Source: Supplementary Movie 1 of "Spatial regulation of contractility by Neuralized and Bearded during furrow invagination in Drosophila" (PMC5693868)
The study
The authors film living early Drosophila embryos and ask whether the E3 ubiquitin ligase Neuralized, and the small Bearded (Brd) family proteins that inhibit it, play a part in the cell shape changes and tissue folding of gastrulation.

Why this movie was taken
It compares a control with two ways of supplying extra Brd-family protein. Three embryos side by side: left, wild-type; middle, mat>mα+Tom (Brd-family proteins mα and Tom over-expressed with a maternal driver); right, sna>BrdR (a stabilised Brd expressed only in the mesoderm). White is Gap43-Cherry, a membrane marker outlining cells. Red lines are the computer segmentation and tracking of cells; blue shading marks central mesoderm cells. The colours are overlays, not extra fluorescent markers. Spinning-disk confocal at 22 °C. The printed clock is in minutes, from -14 to 30 over 45 frames (about 1 min per frame); zero is the onset of apical constriction in individual cells. No scale bar is visible in the frames supplied.

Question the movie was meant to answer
How do the size, shape and position of the central mesoderm cells and the surrounding tissue change over time in each embryo, and are the three alike or different?

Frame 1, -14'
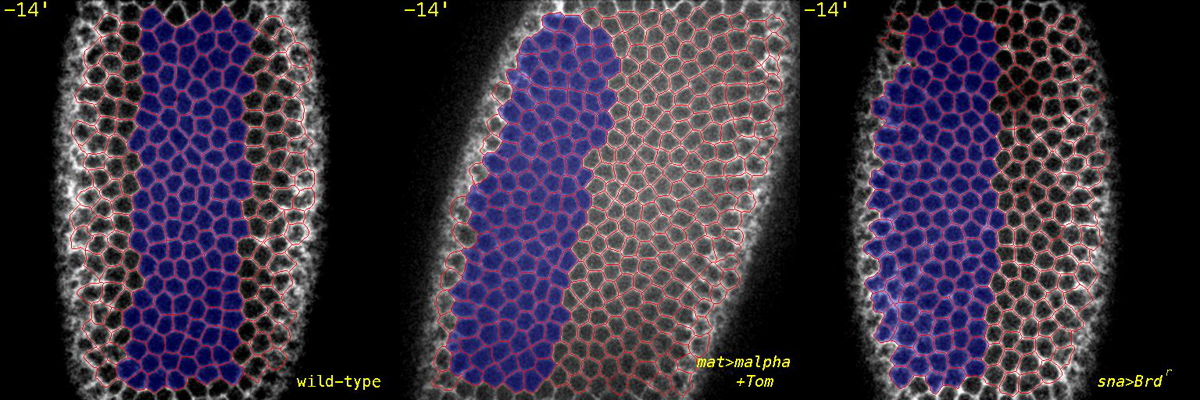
The epithelium here is the ventral side of an early Drosophila embryo, a single sheet of cells wrapped around the yolk, and the tracked central band, about six to eight cells wide, is prospective mesoderm. From other work, Twist and Snail specify these cells and, through Fog/T48 and Rho signalling, drive pulses of apical actomyosin. Adherens junctions transmit that tension, so the apices shrink and the band folds inward. Snail also represses the Brd-family genes in the mesoderm, freeing Neuralized to act there while Brd proteins restrain it in the flanking ectoderm. Supplying mα and Tom maternally, or stabilised Brd in the mesoderm alone, should remove that difference and test whether Neuralized activity helps cells constrict and fold.

At -14 min the mesoderm is still mechanically quiet in all three embryos. Gap43-Cherry outlines rounded polygonal apices of similar size inside and outside the band, with no shrunken row at the midline and no groove, as expected around the end of cellularization, when lateral membranes are probably still growing inward. The three tissues thus start out alike. The bands in the two Brd-family embryos lie nearer one flank because those embryos are rolled, so cells near that edge are seen obliquely and their areas may be underestimated.

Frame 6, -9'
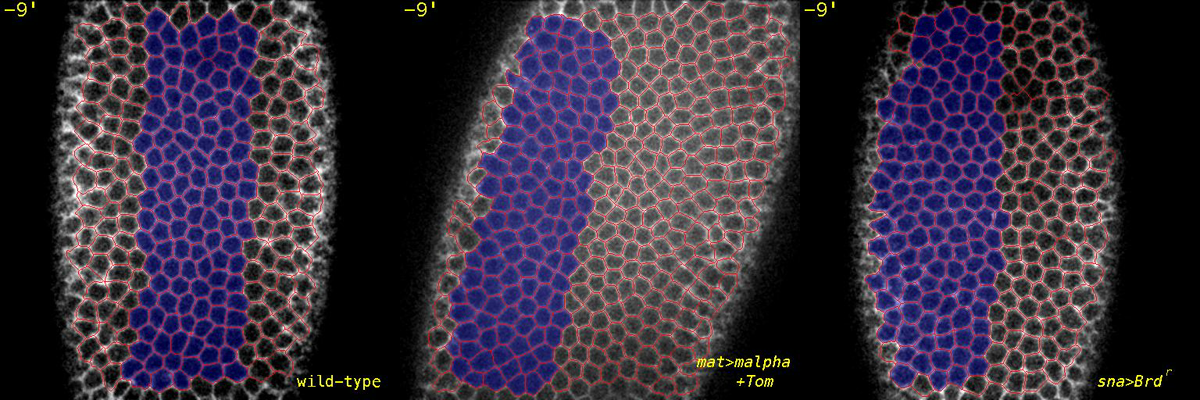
The mesoderm remains mechanically quiet in all three embryos over these five minutes. In the wild type, the tracked cells largely keep their neighbours and apical areas. Their outlines only jostle slightly from minute to minute, with no sustained shrinkage, no stretching along the head-tail axis and no midline furrow. The band keeps about the same width, and flanking cells are not being drawn toward it, so no net inward pull is evident yet.

The mα+Tom and stabilised-Brd embryos behave the same way, so extra Brd-family protein has not visibly disturbed epithelial packing before constriction. That makes a gross early packing defect a less likely explanation for any later difference.

Below this surface, the cells are probably finishing their lateral membranes, while Twist and Snail targets build up ahead of apical myosin recruitment. A membrane marker shows neither process in this surface view, so equal shapes here do not prove equal contractile preparation.

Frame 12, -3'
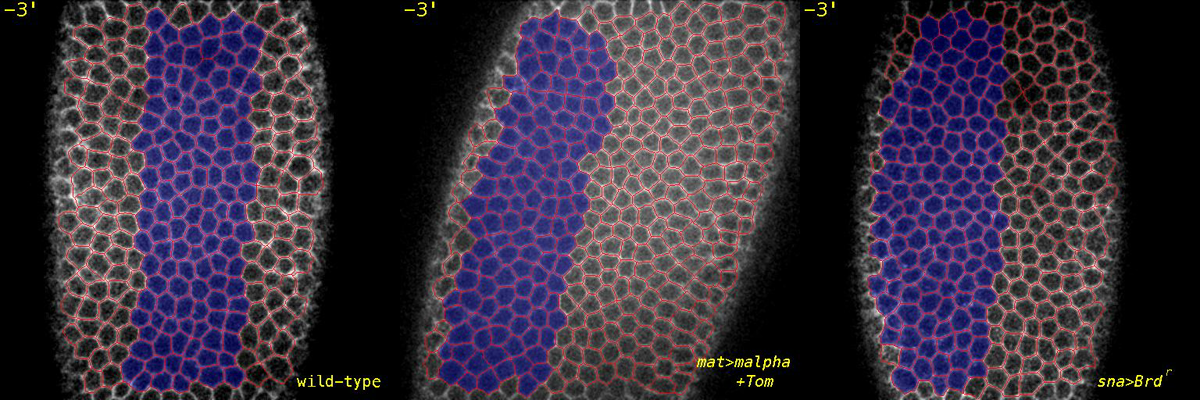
The mesoderm still has not begun net apical constriction in any of the three embryos, which fits a clock that sets zero at constriction onset. In the wild type, tracked cells keep essentially the same neighbours, and the band keeps its width. Individual apices become slightly rounder or more angular from minute to minute, but these changes reverse and do not build into a shrunken midline or stretch along the head-tail axis.

The mα+Tom band shifts slightly toward its nearer flank, most clearly at one end. The ectoderm moves with it and the mesoderm cells do not shrink, so slight embryo rolling or drift is more likely than contraction. The stabilised-Brd band is essentially unchanged.

From other work, weak, unratcheted apical fluctuations precede sustained constriction. The small wild-type changes could be these, but are no larger than segmentation jitter. Apical myosin is probably beginning to assemble, though Gap43-Cherry cannot show it. Any effect of Brd-family proteins on constriction remains untested.

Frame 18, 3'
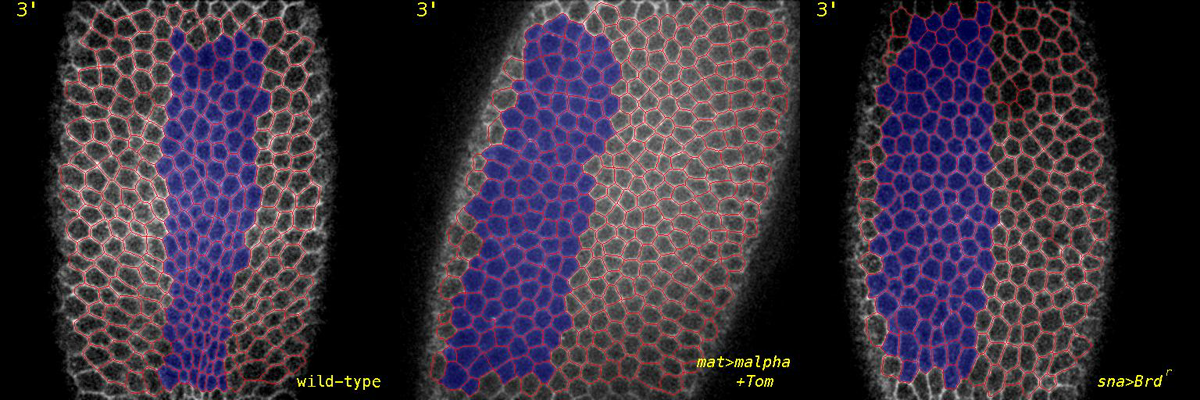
The wild-type mesoderm has begun sustained apical constriction, while the stabilised-Brd mesoderm shows only a first, weak response and the mα+Tom mesoderm none. From about 0 to 1 min, apices shrink near one end of the wild-type band. Shrinkage then strengthens and spreads along the band, so by 3 min that end has about 60% of its former width and the other end over 80%. Many cells still lie side by side across the narrowed region, so the band narrows mainly because apices shrink, not because cells leave.

The shrunken apices lengthen along the head-tail axis, and neighbouring ectoderm cells shift and stretch toward the midline. Tension is therefore passing between cells, probably from ratcheted apical actomyosin pulling on junctions. No groove is open yet.

The stabilised-Brd cells also lengthen along the axis, nearly as much as in the wild type, and their band narrows by up to a tenth, but mean apical area does not fall. Contraction there may be weak or poorly coordinated rather than absent. The mα+Tom cells keep broad, rounded apices. Since stabilised Brd is confined to mesoderm, this favours a local need for Neuralized activity in timely, effective constriction.

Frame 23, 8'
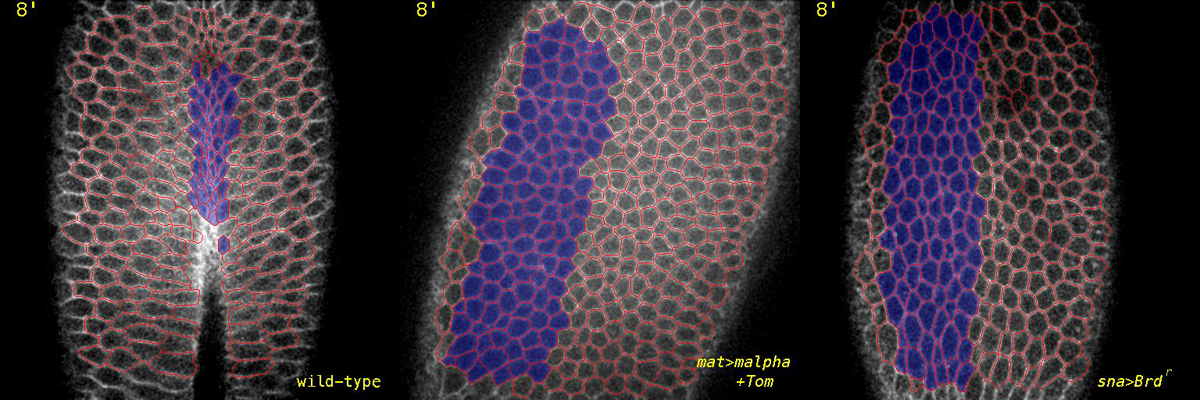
The wild-type mesoderm moves from constriction to invagination. Apical shrinkage spreads to the lagging end, and its cells narrow across the band and lengthen along the head-tail axis. A groove opens at the first-constricted end by 6 min and runs along about a quarter of the original band by 8 min, with crowded membranes just ahead of it. Tracked cells disappear there because they sink below the imaged surface, and tilted membranes probably make the Gap43-Cherry signal intense at the fold. Ectoderm cells stretch strongly toward the midline, most beside the groove, as expected if mesodermal tension, probably from actomyosin coupled through junctions, pulls them in.

The stabilised-Brd mesoderm keeps narrowing, to about three quarters of its original width. Both edges move inward and the apices lengthen strongly along the axis, so rolling alone is unlikely. Mean apical area falls only slightly, with some cells shrinking while others stay as large as before, which suggests weak, uneven contraction rather than complete failure. The mα+Tom cells stay broad and round, and their band narrows only slightly. No groove forms in either Brd-family embryo. The stronger block could reflect earlier or higher inhibitor levels, though one embryo each cannot establish that.

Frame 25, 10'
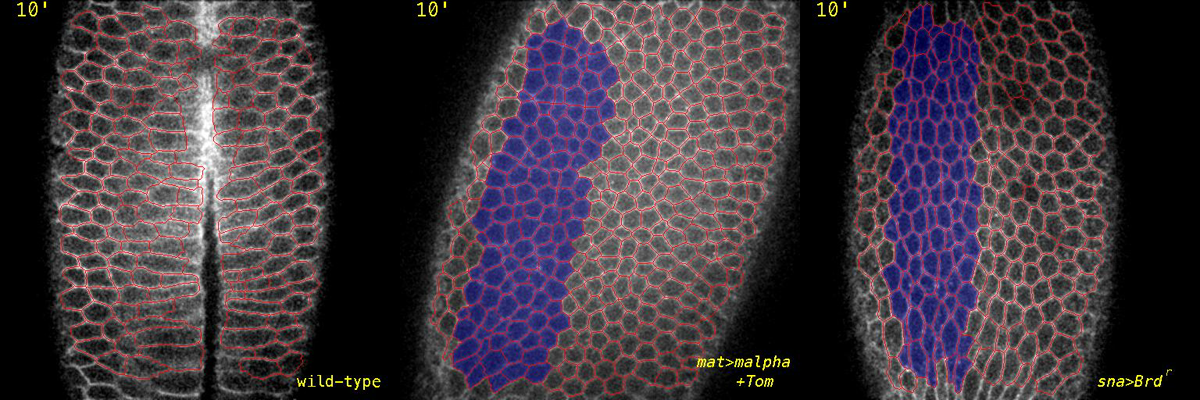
The wild-type mesoderm completes its disappearance from the surface within about two minutes. At 9 min, the midline cells at the lagging end are crowded into tiny, membrane-dense apices, too small to track, while a single broken row of broader marginal mesoderm cells remains on each side. By 10 min these too are lost from tracking and a bright seam runs along the midline. Central cells therefore go in first and marginal cells follow, fitting the higher contractility reported near the midline. The open groove advances and its older part narrows as the ectodermal lips approach each other. Flanking cells stay stretched toward the midline, so the tissue is probably still being pulled by the internalizing mesoderm below this view.

The stabilised-Brd band keeps narrowing, losing nearly another tenth of its area in two minutes, with narrow, strongly lengthened apices beside broader ones, which suggests weak, uneven contraction. Most mα+Tom apices remain broad and round, although that band too has become slightly narrower. With neither band folding, the gap from wild type now includes internalization, though delay is still possible.

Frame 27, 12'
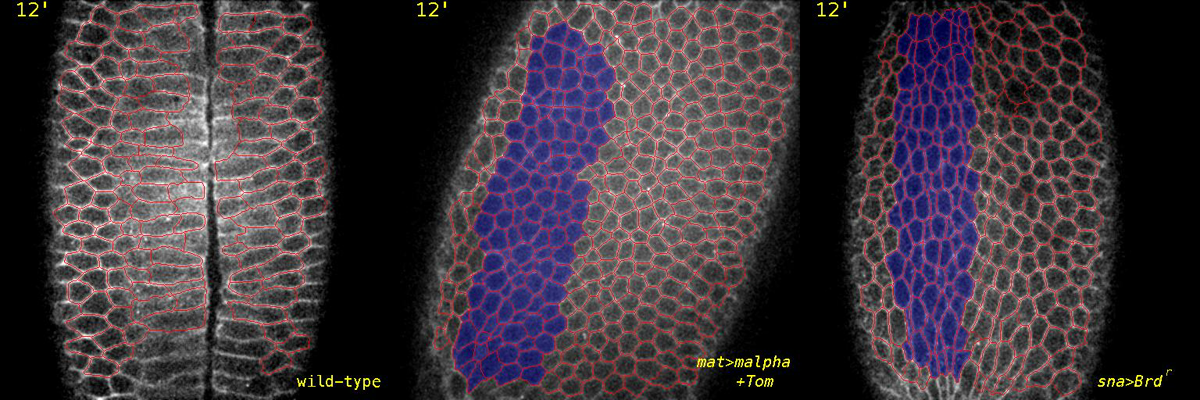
The wild-type ventral furrow now runs the full length of the view. At the lagging end, the membrane-dense seam sinks and gives way to an open groove by 11 min, so this last stretch folds in about a minute, faster than the groove first advanced. By 12 min the ectodermal lips nearly touch along much of the midline. Cells beside the lagging end now stretch toward the groove as strongly as those at the older end, while cells farther out stay more rounded. The internalizing mesoderm is probably still pulling the ectoderm in from below, though pushing from the lateral tissue, which shows signs of compression in other work (PMC9081377), could also contribute. Some cells at the lips have lost their outlines, probably because their apices tilt into the groove.

The stabilised-Brd mesoderm continues its slow narrowing, mainly because a subset of its cells keeps shrinking while the largest hold their area. Most mα+Tom apices stay broad, but a minority are now smaller, most clearly at the band's lower, flank-side corner where oblique viewing may contribute. Neither band folds, so this uneven contraction has not yet been enough to bend the sheet.

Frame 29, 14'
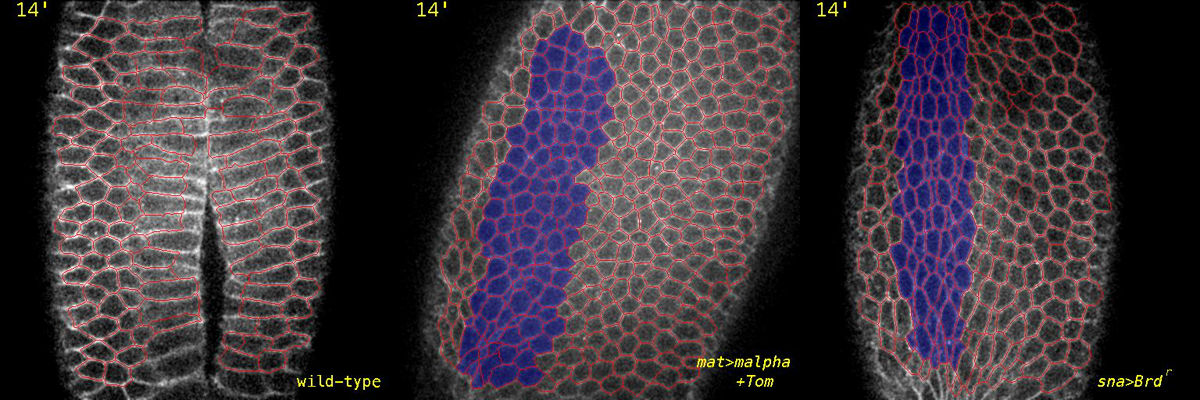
The wild-type ectoderm begins to seal over the internalized mesoderm, but only along part of the midline. Over about half of the furrow, the two lips meet by 13 min and the open slit becomes a membrane-rich seam, leaving a short gap at the far end. Toward the other end, the groove instead widens steadily into a wedge by 14 min. Its lips move apart, perhaps because inward pull has eased there or axial tissue movements spread them; a shift in imaging depth across the sloping lips could also contribute. Cells beside both regions stay stretched toward the midline, so closure has not yet relaxed the ectoderm.

The stabilised-Brd mesoderm narrows by about another tenth and its apices lengthen further, without a groove. The mα+Tom band also narrows slowly: scattered cells shrink among neighbours that stay broad, without clear lengthening along the axis. Constriction is thus patchy rather than collective in both, and both mesoderms stay at the surface while the wild type closes over its own.

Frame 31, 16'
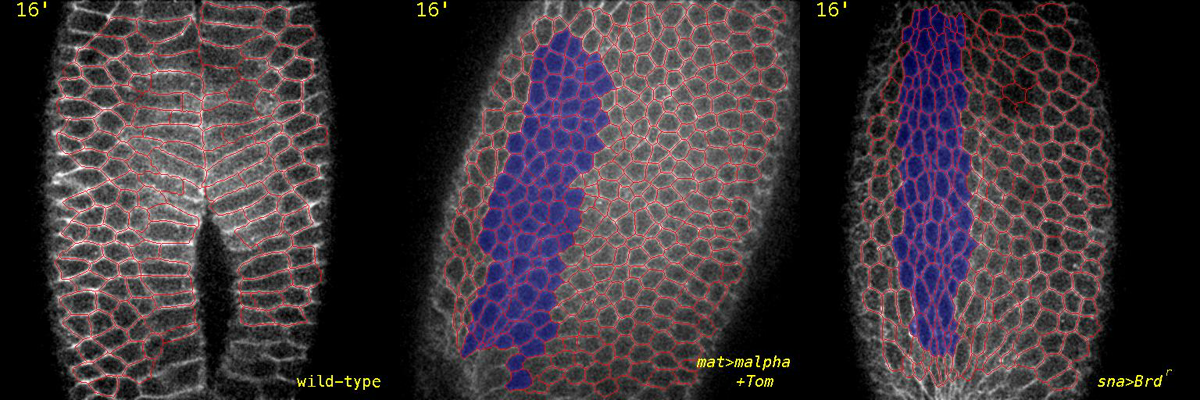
The wild-type ectoderm nearly finishes sealing at the far end. The short gap left there shrinks to a sliver at the edge of the view, so the seam now runs over about half the view. It does not zip onward, because the edge of the open groove barely moves while its lips keep separating, turning the wedge into a spindle-shaped opening. The steady widening makes a momentary focus shift less likely. Cells flanking the seam near the opening tilt in a chevron, with their midline ends shifted toward the open groove. Midline tissue is thus being displaced along the axis relative to lateral tissue, perhaps as germband extension begins.

The stabilised-Brd mesoderm narrows further and also begins to shorten: its tapered end moves toward mid-band faster than the far end moves the same way. Stretched cells still converge beyond that tapered end, perhaps around a forming fold, but mesoderm is not being pulled out toward it. The mα+Tom band is now about a fifth narrower at mid-band than at 0 min, with broad cells still present. Its lower end recedes mainly because cells leave the in-focus, tracked area.

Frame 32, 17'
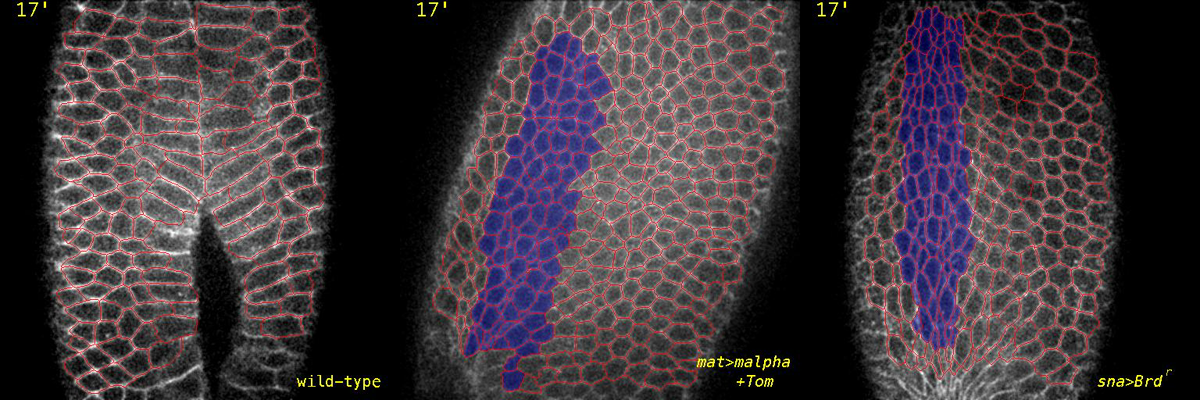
The wild-type ectoderm keeps shearing along the head-tail axis beside its sealed midline rather than zipping further. Lip cells on both sides of the opening move together toward its open end, farther than the seam's edge does, and this slightly outpaces the more lateral cells. The chevron near the edge steepens, with rows farther along one lip now tilting too. The edge barely moves while the opening widens a little more, mainly on that side. This coordinated displacement strengthens the case for axial tissue flow, probably early germband extension, though whole-embryo drift may add to it. Long cells still flank the opening, so the ectoderm has not relaxed.

The stabilised-Brd mesoderm stays at the surface and keeps narrowing slowly. Its tapered end and the dense membranes beyond it move together toward mid-band, while the far end hardly moves, so the band is shortening along the axis rather than being drawn outward. Active contraction or pushing from beyond the end could do this. The mα+Tom band also narrows a little, with many apices still broad, and the small changes at its lower end reflect tracking loss.

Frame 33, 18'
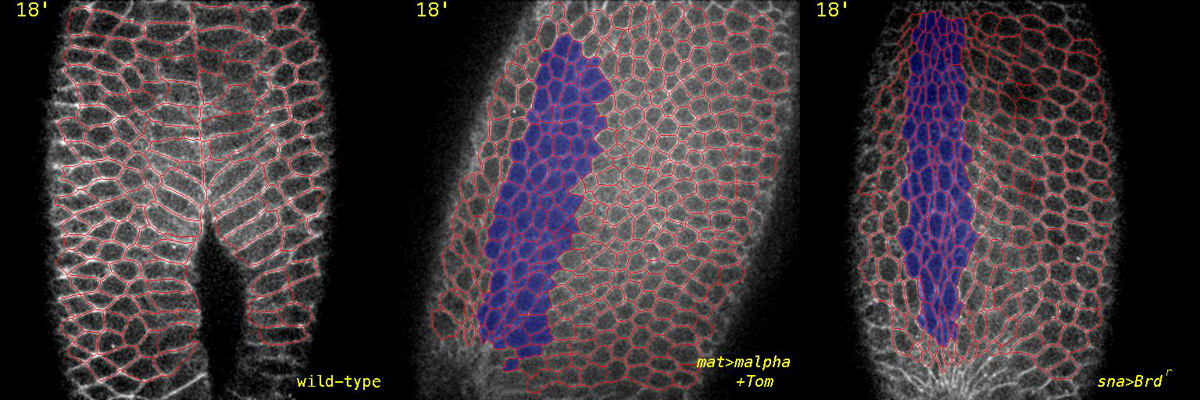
The wild-type ectoderm continues its axial flow, and the seam still does not zip. Lip cells on both sides slide toward the open end, moving farther than lateral neighbours high on the flank. The last tracked contact across the midline moves much less, so cells that bordered it at 17 min now lie on the opening's lips, although the dark gap itself moves at least as far as the lips. The seam may therefore be yielding slightly there, perhaps because axial shear and lateral tension outweigh new adhesion, or contacts may simply be hard to resolve at this depth. Farther down the flank, lateral cells move nearly as far, so some of this is bulk tissue or embryo movement. The lip cells remain long.

The stabilised-Brd band narrows along its length by a few percent and shortens, as its two ends move toward each other. The converging membranes travel with its tapered end, so this looks like continued slow contraction rather than an external pull on that end. The mα+Tom band narrows too, although its larger cells stay broad. Streaked membranes gather beside its lower end, hinting at a fold there, not just tracking loss.

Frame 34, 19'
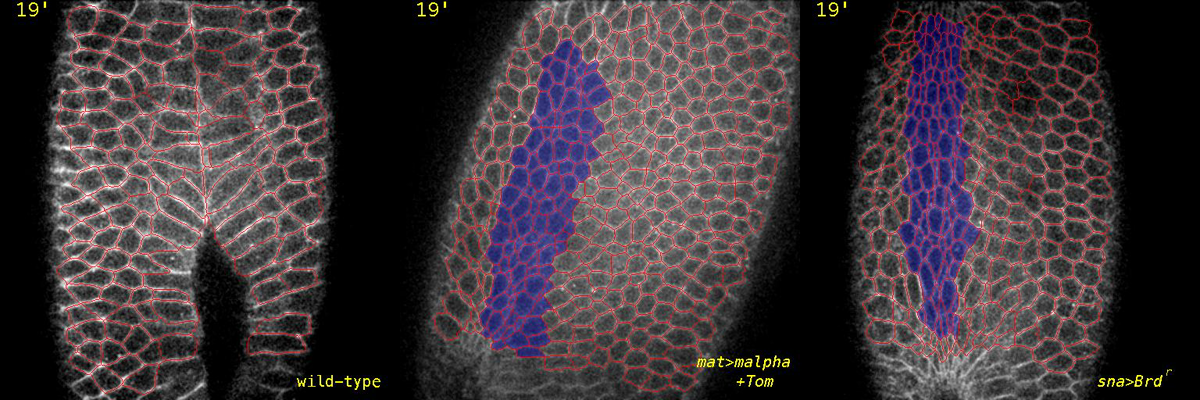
The wild-type ectoderm keeps flowing along the head-tail axis, and the seam's edge moves with it or slightly ahead. Lip cells on both sides of the opening shift toward the open end, and the edge gains a little on them, so the cells that faced the gap a minute ago meet again. The apparent yielding at 18 min was therefore brief, or partly due to unresolved contacts, and there is no lasting zipping or opening. The opening mostly shifts rather than widens. Higher lateral cells lag and preserve the chevron, as axial shear would produce, but lower flank cells travel nearly as far, so bulk movement contributes.

In both Brd-family embryos, streaked membranes spread around the convergence at one end, supporting a fold there. The stabilised-Brd tapered end again moves toward mid-band with its surrounding tissue, and the whole band narrows. The mα+Tom band loses end cells from tracking, probably as they tilt or blur, while smaller apices become more common among those that remain broad. Neither mesoderm invaginates.

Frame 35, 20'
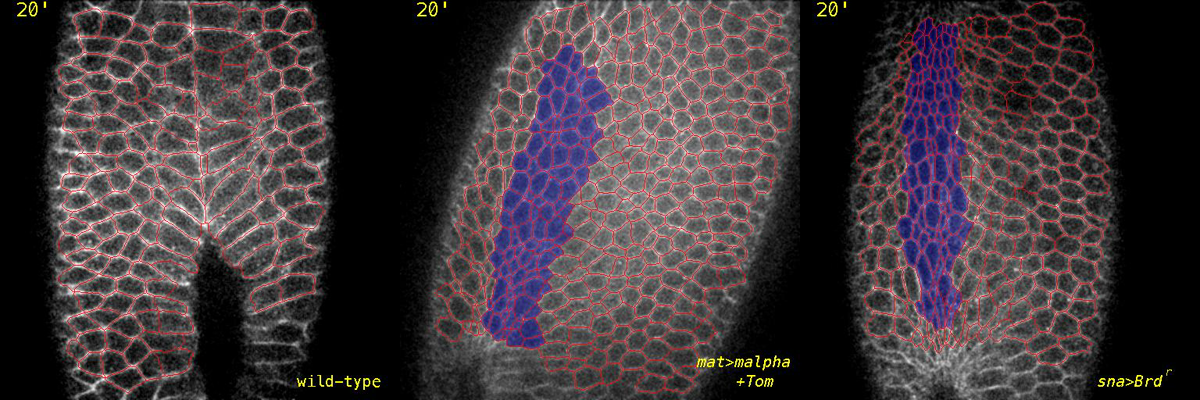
The wild-type ectoderm continues its axial flow. The edge of the seam and the lip cells beside it shift together toward the open end, with the edge slightly behind, so the seam again does not zip and the chevron persists.

The mα+Tom tissue is also shearing without any invagination. Mesoderm and neighbouring ectoderm cells slide toward the band's lower end, while cells farther out on the flank move much less. This difference has built up since about 10 min and is now clear. Neighbours mostly stay together. A graded shift is unlikely to be pure drift, although rolling of the curved embryo may add to it. If it is early germband extension, it does not need a completed furrow, consistent with axis extension in twist mutants, which lack mesoderm invagination (PMC11081494). The band also keeps narrowing, to about two thirds of its original mid-width.

The stabilised-Brd mesoderm narrows and stays at the surface. A small dark pit becomes clearer among the membranes beyond its tapered end, strengthening the case for a local fold, and both move toward mid-band together. The mα+Tom band loses a little length at its lower end, probably through tracking loss.

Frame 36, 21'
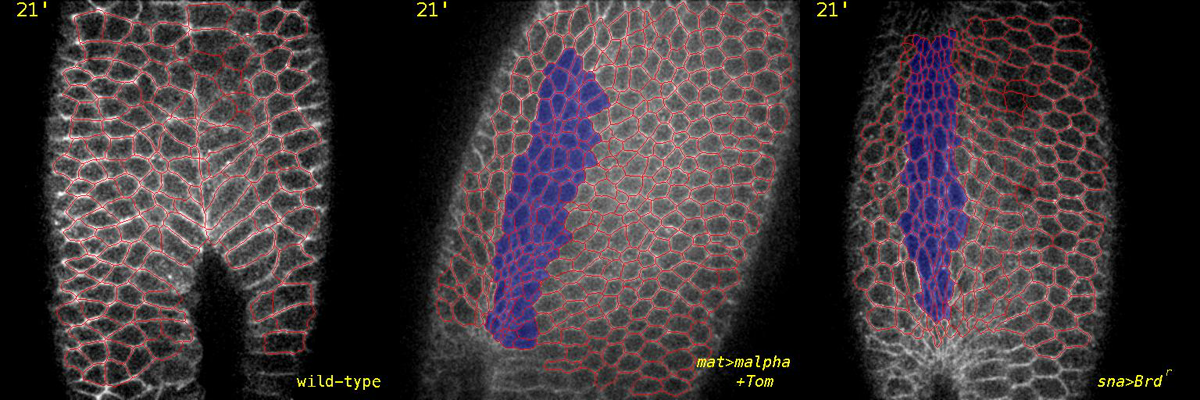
The stabilised-Brd mesoderm continues to contract in both directions while still at the surface. Its tapered end moves toward mid-band by about half a cell length in this minute, carrying the converging membranes and the clearer dark pit with it, while tissue near the far end is almost still. Flanking ectoderm on that side moves the same way, though less. The two ends of the mesoderm are thus approaching each other, which whole-embryo drift cannot produce. The far end of the tracked band also retreats, but this is because the last row of cells blurs and leaves tracking there, not because the tissue slides. The narrow, lengthened apices do not sink along the midline, so this is slow contraction or compression, not yet furrowing.

The wild-type ectoderm continues its flow. Seam edge and lip cells advance together toward the open end, the chevron persists and the opening keeps about the same width, so the ectoderm neither zips further nor visibly yields.

The mα+Tom band narrows a little along most of its length, most at the lower end, with larger apices surviving mid-band and near the far end.

